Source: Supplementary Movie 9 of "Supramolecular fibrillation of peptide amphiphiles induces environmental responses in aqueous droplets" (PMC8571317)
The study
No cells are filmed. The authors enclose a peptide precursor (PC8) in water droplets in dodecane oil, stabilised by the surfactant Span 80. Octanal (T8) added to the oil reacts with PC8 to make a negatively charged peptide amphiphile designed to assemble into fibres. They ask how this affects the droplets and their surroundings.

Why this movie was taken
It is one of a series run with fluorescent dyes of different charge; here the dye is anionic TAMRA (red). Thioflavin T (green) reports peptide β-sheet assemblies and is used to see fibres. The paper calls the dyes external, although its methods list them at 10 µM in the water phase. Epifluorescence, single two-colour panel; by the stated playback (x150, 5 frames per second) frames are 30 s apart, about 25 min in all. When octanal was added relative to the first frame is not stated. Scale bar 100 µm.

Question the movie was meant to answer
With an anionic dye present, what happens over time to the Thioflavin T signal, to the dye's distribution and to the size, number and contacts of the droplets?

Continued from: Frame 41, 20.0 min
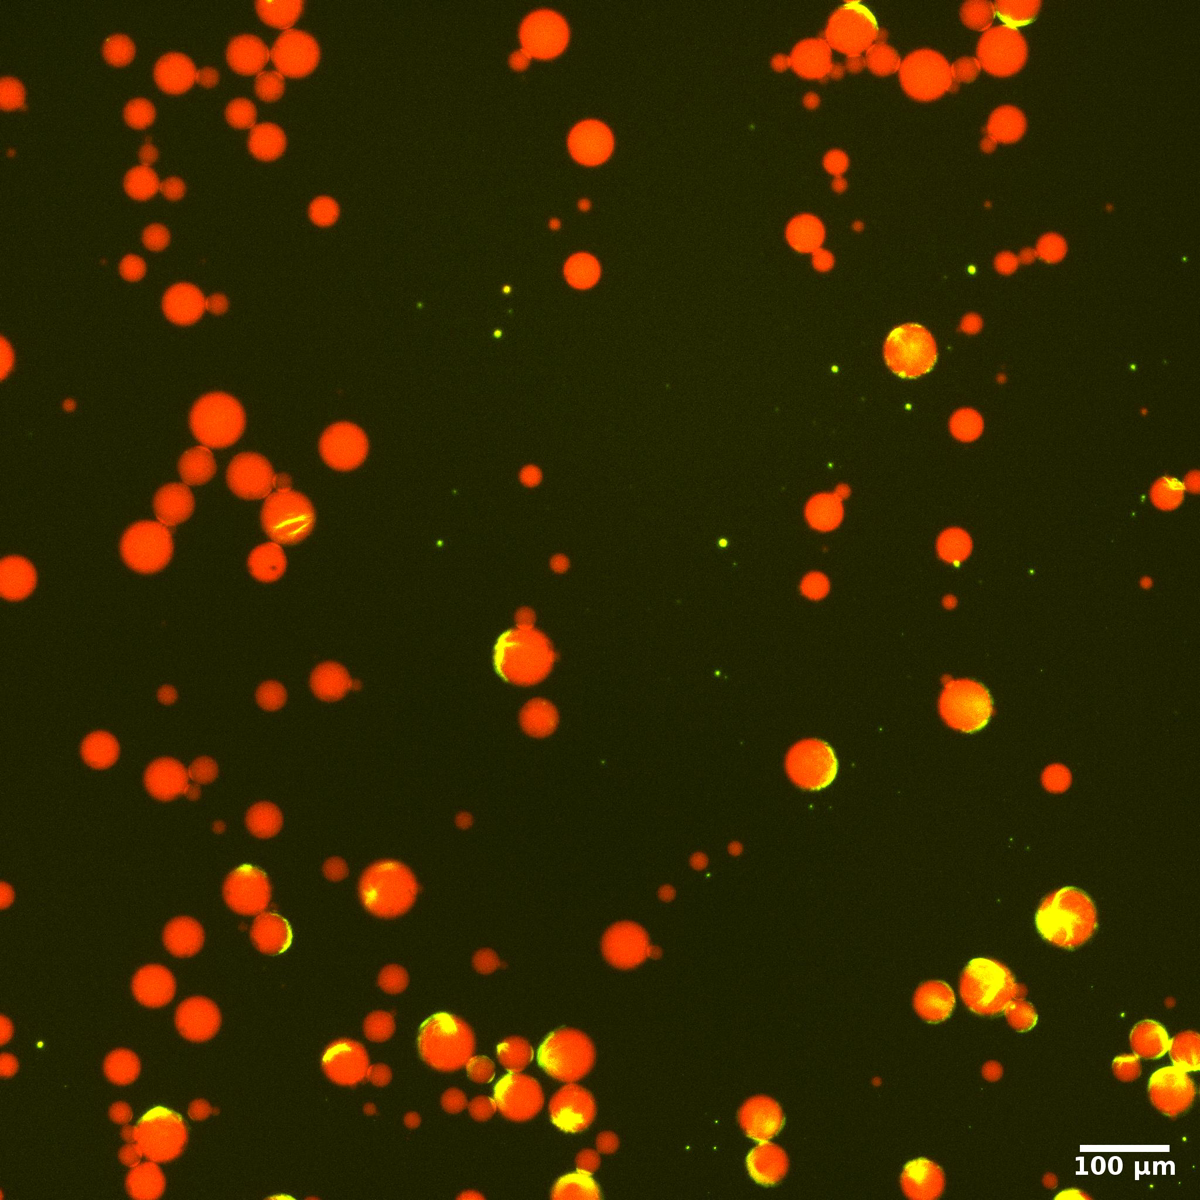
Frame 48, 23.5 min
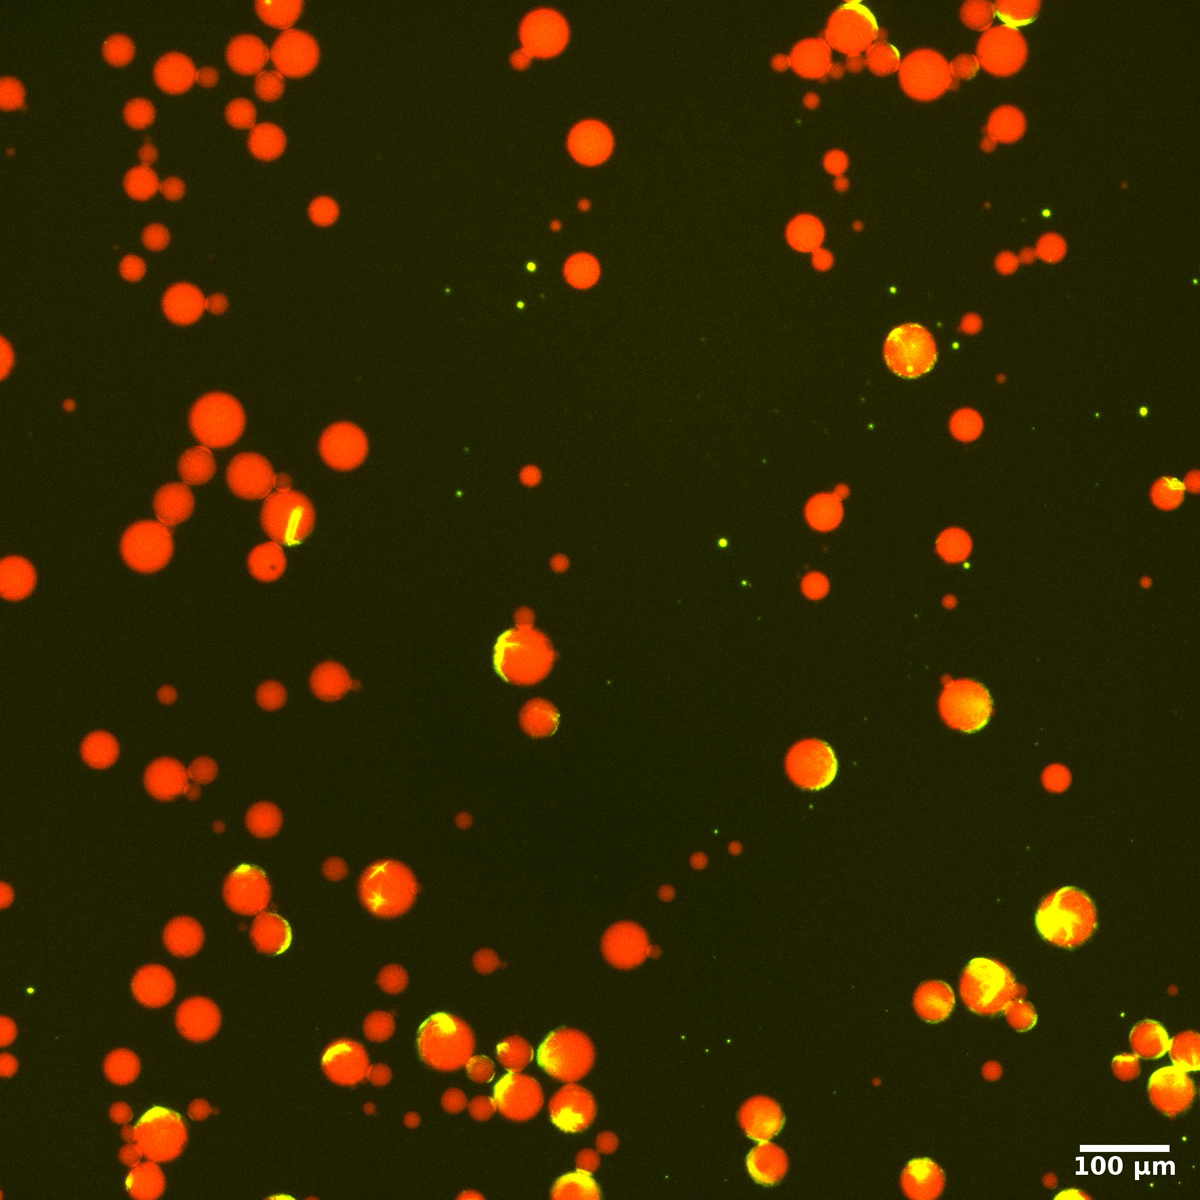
Peptide assembly is recruiting droplets again, so the shift I described at 20.0 min was only a pause. The droplet just below the central assembled one, which has carried small ThT specks since the start, gains an edge patch and faint internal threads from about 21.5 min. That long delay again shows that an existing speck does not by itself trigger a network. Smaller members of the upper cluster gain rim signal, and so does one touching a lit droplet near the lower edge. These are mostly small or mid-sized droplets close to assembled ones, which fits a shared local octanal supply or seeding between neighbours. Contact is not sufficient, though: the partners of the banded droplet remain unlit. A tiny TAMRA-containing droplet near the side of the field also becomes ThT-bright at 21.0 min.

The banded droplet's pair swings from oblique to nearly upright, about 60° between 20.5 and 23.5 min, while thickening into a bar that reaches the rim, probably a coherent fibre bundle turning inside or with its droplet. Star-like ThT clusters sharpen in another droplet. A speck held at an unlit droplet's edge has separated by 23.5 min, leaving it unlit. TAMRA remains inside. Small droplets continue to shrink, without fusion.

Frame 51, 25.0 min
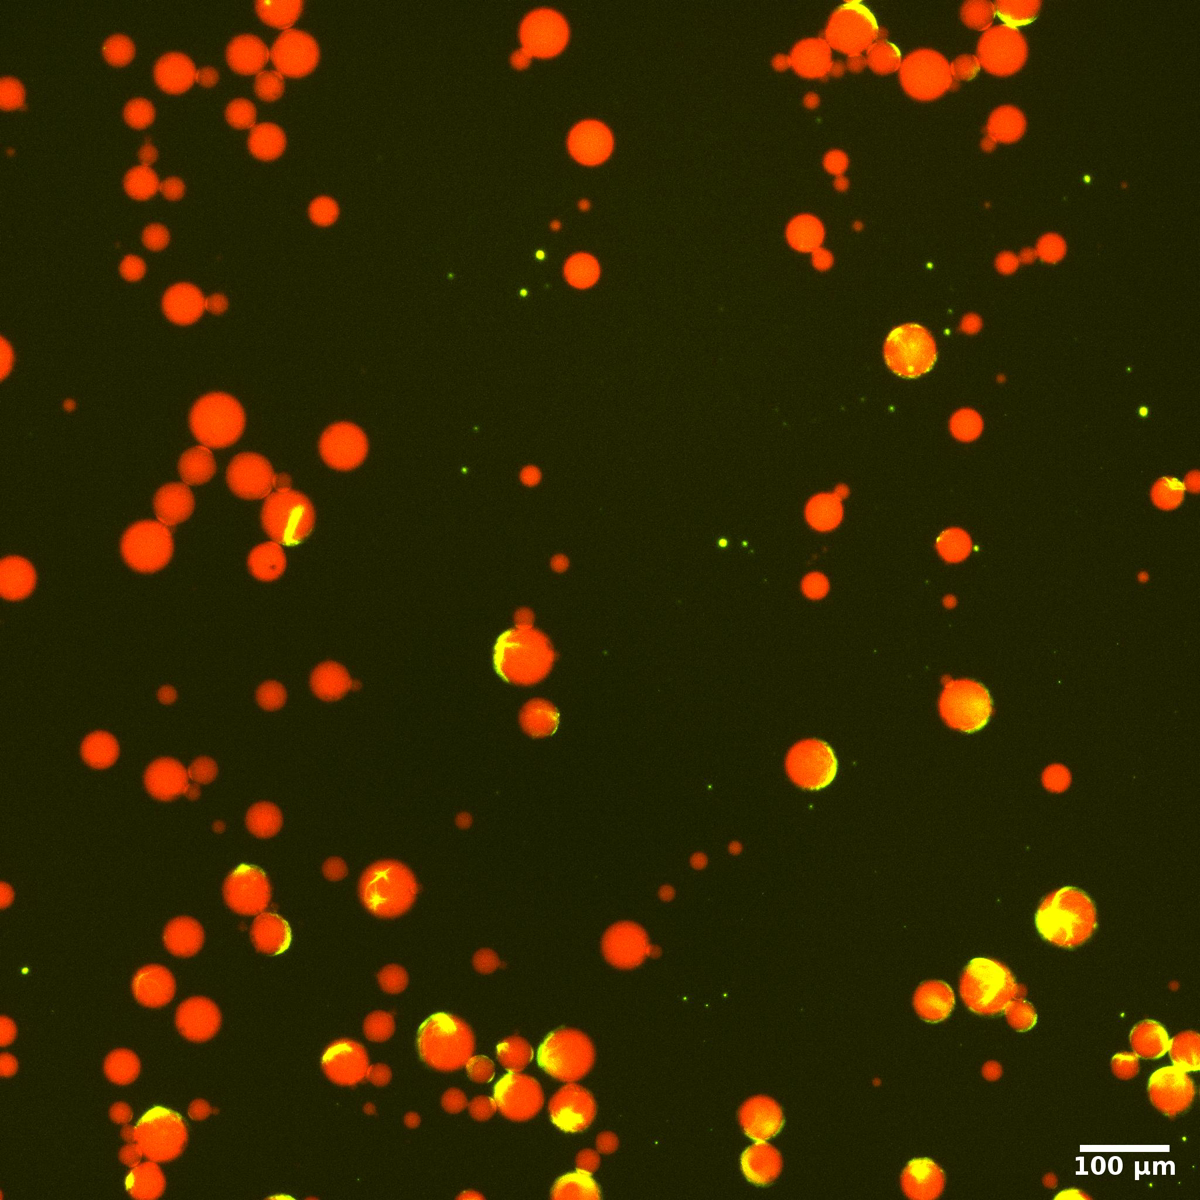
Peptide assembly is still recruiting droplets at the end of the movie. A mid-sized droplet that had been essentially unlit gains a faint ThT point on its rim by about 24.0 min, which brightens into a small patch by 25.0 min. The ThT-positive speck that had touched it earlier creeps around the opposite side, so seeding at the current contact looks unlikely, though the earlier contact cannot be excluded. Another droplet, near the lower assembled pair, gains a thin rim arc and faint internal threads from about 24.0 min while its neighbours stay unlit.

Existing fibre masses mostly hold their shape, including the paired bands, though the star-like clusters rearrange into longer threads. Some oil specks drift 45-60 µm in 1.5 min past stationary droplets; others stay fixed, probably adhering to the floor.

Overall, assembly has been asynchronous and remains incomplete. TAMRA stays in the droplets without detectable release, though its enrichment on or exclusion from fibres is unresolved under the ThT overlap. Contacts have rearranged without evident fusion. Droplets wider than about 38 µm have changed by only a few percent at most, but those of about 11-18 µm have lost about a quarter of their diameter and those of 18-22 µm about 14%, consistent with slow water loss to the oil or to larger droplets.

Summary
Water droplets carry the precursor PC8 and are kept apart in oil by Span 80. Octanal from the oil should convert PC8 into an anionic amphiphile that stacks into β-sheet fibres, reported by Thioflavin T (ThT). At 0 min one droplet already held ThT-positive clumps and a few held specks, so some aggregates existed before the main onset. A strong oil flow then replaced much of the population and faded unevenly by about 3 min. In the settled field, assembly began at 3.5 min in a cluster at one corner, reached droplets along the lower edge by 6.5-9.5 min, then scattered, mostly large droplets elsewhere by 12-16.5 min. Recruitment slowed, then resumed, and continued to 25 min. Many droplets switched within about 30-60 s, as rim arcs or as internal threads and patches that gathered into caps or bundles. Tiny droplets also switched, becoming the ThT-bright specks of the oil. Uneven octanal supply combined with chance nucleation probably explains this asynchrony. By the end roughly 40 of about 140 followed droplets were lit; several large ones in the far upper region were not.

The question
The movie answers this partly. ThT clearly rises, from a few specks at 1.5 min to masses in one corner at 6.0 min and caps, arcs and bundles in many droplets at 16.5 and 25.0 min. TAMRA is in the droplets from the start and shows no release. In smaller droplets, where it is not at the recording's ceiling, it brightens by roughly 10% between 3 and 15 min in lit and unlit droplets alike, so this gain is not tied to fibres; water loss, uptake from oil or an optical change could contribute. Whether fibres bind or exclude TAMRA is hidden by ThT overlap and saturation. Large droplets keep their size to within a few percent, but those of 11-18 µm lose about a quarter of their diameter and many tiny ones fade from view or turn into ThT specks. No fusion is evident. Contacts formed mainly through early flow, before assembly was visible, and later changed little. In the paper's Rhodamine B movie the dye starts in the oil and ends on the fibres, the opposite starting distribution, so comparing the two cannot by itself test like-charge repulsion.

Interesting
The ThT-positive specks that multiply in the oil from about 6 min include assembled droplets: in six cases a tiny TAMRA-containing droplet turned ThT-bright within one 30 s step (9.5 to 21.0 min). I am confident of these cases; most specks could not be traced, so shed aggregates remain possible. The specks also have signal in the TAMRA channel, though ThT may leak into it. Labelled PC8 and a second water-phase dye would show whether all are droplets.

Large droplets light most often: about three quarters of those wider than 58 µm, against fewer than one in ten below 30 µm, apart from the tiny ones that become specks. Chance nucleation rising with volume or interface area, overlaid on an octanal gradient, is plausible, but size and place are mixed here. For lysozyme in far larger droplets, smaller volume shortened the lag [PMC9143811], so the rule is not general. Pre-existing specks were weak predictors: one specked droplet built a network by about 5 min, another only from 21.5 min. Uniform droplets under even octanal, with added seeds, would test this.

Many fibre masses form one-sided caps that hold their orientation from 16.5 to 25.0 min, whereas one paired bundle turned by about 60° before settling. Fibres may anchor to the interface or stiffen it, giving a droplet polarity; sedimentation or adhesion to the floor could also hold it. I am unsure. Photobleaching recovery, three-dimensional imaging and micropipette aspiration of capped and bare sides would help.

